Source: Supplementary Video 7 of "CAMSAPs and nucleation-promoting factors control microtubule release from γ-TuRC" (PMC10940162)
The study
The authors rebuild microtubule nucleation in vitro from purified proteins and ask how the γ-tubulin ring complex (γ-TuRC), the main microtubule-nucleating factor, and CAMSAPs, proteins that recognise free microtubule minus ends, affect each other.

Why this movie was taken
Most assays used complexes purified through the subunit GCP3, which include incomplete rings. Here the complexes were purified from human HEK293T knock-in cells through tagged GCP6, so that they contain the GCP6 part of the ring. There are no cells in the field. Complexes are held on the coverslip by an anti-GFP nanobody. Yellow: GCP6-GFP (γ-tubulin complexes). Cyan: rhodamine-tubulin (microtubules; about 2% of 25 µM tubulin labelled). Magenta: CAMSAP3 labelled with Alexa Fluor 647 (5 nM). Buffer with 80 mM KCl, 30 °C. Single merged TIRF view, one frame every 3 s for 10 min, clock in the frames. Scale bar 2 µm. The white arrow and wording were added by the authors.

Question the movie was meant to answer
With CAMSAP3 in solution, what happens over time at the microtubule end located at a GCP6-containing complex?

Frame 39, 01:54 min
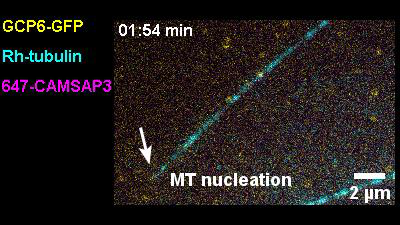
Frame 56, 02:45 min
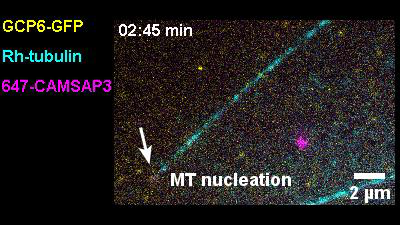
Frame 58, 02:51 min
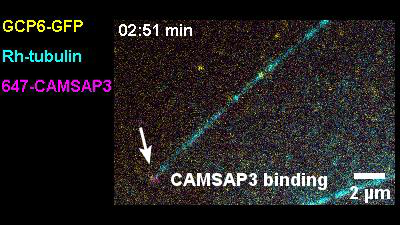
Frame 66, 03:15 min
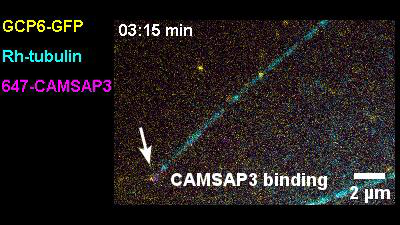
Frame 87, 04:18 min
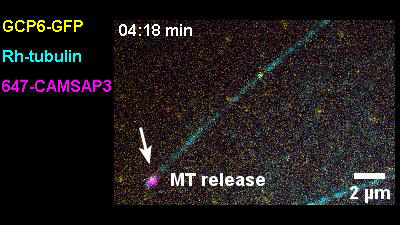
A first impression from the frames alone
CAMSAP3 binds and accumulates at a still-anchored minus end before the end leaves the γ-TuRC, which stays on the glass. The frames show no sustained CAMSAP3 for almost 3 min. A weak spot then appears at about 02:48, a bright compact spot is present by about 04:06, and only then does signal extend beyond the site while GCP6 stays. A tightly closed cap should offer CAMSAP3 no site, so a GCP6-containing complex must leave or acquire an opening. Inference: CAMSAP3 may enter at an imperfect ring-lattice interface and weaken it. Spontaneous loosening followed by CAMSAP3 capture would give the same order.

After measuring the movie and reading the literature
CAMSAP3 binds the anchored end before release
In this movie a protein that recognises microtubule minus ends lands on an end still sitting at its nucleating complex, stays at a steady level for about half a minute, and then builds up as the end grows away and the complex stays behind; the paper already reports and explains this order of events.

First, what cannot be tested: the movie does not show whether the ring still grips the end, nor what frees it, and it contains one event.

A microtubule end made by a γ-tubulin complex is supposed to be capped, and CAMSAP3 is supposed to recognise only free minus ends. The first reader noticed CAMSAP3 landing on an end still at its GCP6 complex and only later leaving it. That order is real here (1 of 1). For 54 frames the site carries no CAMSAP3 above baseline; signal steps up at frames 55-57 (02:42-02:48), above anything at 80 background sites. It stays flat until about frame 68, then climbs. The CAMSAP3 half-maximum edge holds at 0.08 µm to frame 71, creeps to 0.21 µm at frame 83 and is 0.41 µm at frame 87. GCP6 stays near its place and the shaft speckles do not slide, so lattice is added at the minus end. Whether the brightening from frame 68 to 77 precedes the first growth is below resolution. The fitted GCP6 spot did shift by 0.11 µm, mostly sideways, probably from colour leakage.

Sister movies show both outcomes. Two other released ends with recorded arrival show binding first (Video 4 by eye; Video 3 top end at coarse sampling). A third is bound for over three minutes before growing. In Video 5 CAMSAP3 stays over eight minutes with no outgrowth. In Video 2 an end grows past its complex with chTOG and no CAMSAP. Binding is therefore neither sufficient nor strictly necessary for release.

Cause is not settled by the movie: spontaneous loosening followed by capture would look the same. The paper's populations favour an active role: very little release without CAMSAP3, 15% with it, and CAMSAP1 binds but seldom releases. The entry point and loosening mechanism remain inferred, supported by cryo-EM of misaligned capped ends that bind CAMSAP2 (PMC11099078).

None of this is new. The paper states the order, plots the delays (50-350 s, Fig. 3j), shows the GCP6 example in separate channels (Fig. 3l,m) and draws the imperfect-interface model (Fig. 8f). The no-CAMSAP3 control was done. In this event clear edge movement at frames 81-87 gives roughly 72-90 s, inside their range; the earlier intensity ramp, 33-39 s, is a different criterion. What remains is the flat CAMSAP3 level before growth, from one event in a compressed merged video.

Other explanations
1. Spontaneous loosening, then CAMSAP3 capture and growth. Same order in one movie, so this movie cannot exclude it. For: Video 2 shows release with no CAMSAP. Against as the full account: in matching buffer release without CAMSAP3 is far rarer, and CAMSAP1 binding does not raise it. Partial loosening could still be what permits binding. About 18%.

2. Growth begins before CAMSAP3 arrives (the stated refuter). Against: tubulin edge stays at 0.01-0.08 µm over frames 55-69. Limit about 0.1 µm with 2% labelling, so growth by a few tubulin layers is not excluded. About 5%.

3. Step caused by saturation, bleed-through or misregistration. Against: at most 0.4% clipping in the plateau, no matching step in GCP6 or tubulin, step exceeds all 80 background sites. About 2%.

4. Incomplete ring. GCP6 tagging does not prove a complete ring, as the authors concede in review. GFP counting found similar intensities with and without release. Compatible with the best explanation and not excluded for this one particle.

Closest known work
PMC10940162 (source, opened): nearest; same event, same intervals, same model. Left as new: only the flat CAMSAP3 level before growth, in one event.
PMC11099078 (opened at passages): cryo-EM of γ-TuRC-capped minus ends, partially closed, misaligned protofilaments, CAMSAP2 binds the capped end and this is proposed to prepare release; differs in Xenopus extract, CAMSAP2, no time course seen in the passages read.
PMC10450741 (opened at passages): KIF2A plus spastin uncap γ-TuRC-nucleated microtubules; different factors, depolymerisation after release.
PMC9930161 (opened at passages): nucleated ends stay capped for tens of minutes; baseline without CAMSAP.
PMC7280788 (abstract only): human γ-TuRC stably caps the ends it nucleates.
PMC6868217 (abstract only): CAMSAP CKK domains bind the intradimer, interprotofilament junction.

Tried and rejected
A pure-ramp build-up from first arrival fitted worse than step-plateau-ramp, which has more free parameters. A tubulin edge moving before CAMSAP3 was not found within about 0.1 µm. Duplicate frames and plateau saturation were not found. Automated traces of Video 4 and of Video 3 (both ends; arrows, labels or saturation) were discarded; only visual crops are used. The first Video 5 trace was misplaced and replaced by a check. GCP6 position after frame 100 was not used because clipped CAMSAP3 leaks into unmixed yellow. My earlier claim that most accumulation coincides with growth was dropped, because it relied on a threshold edge that brightening alone can shift.

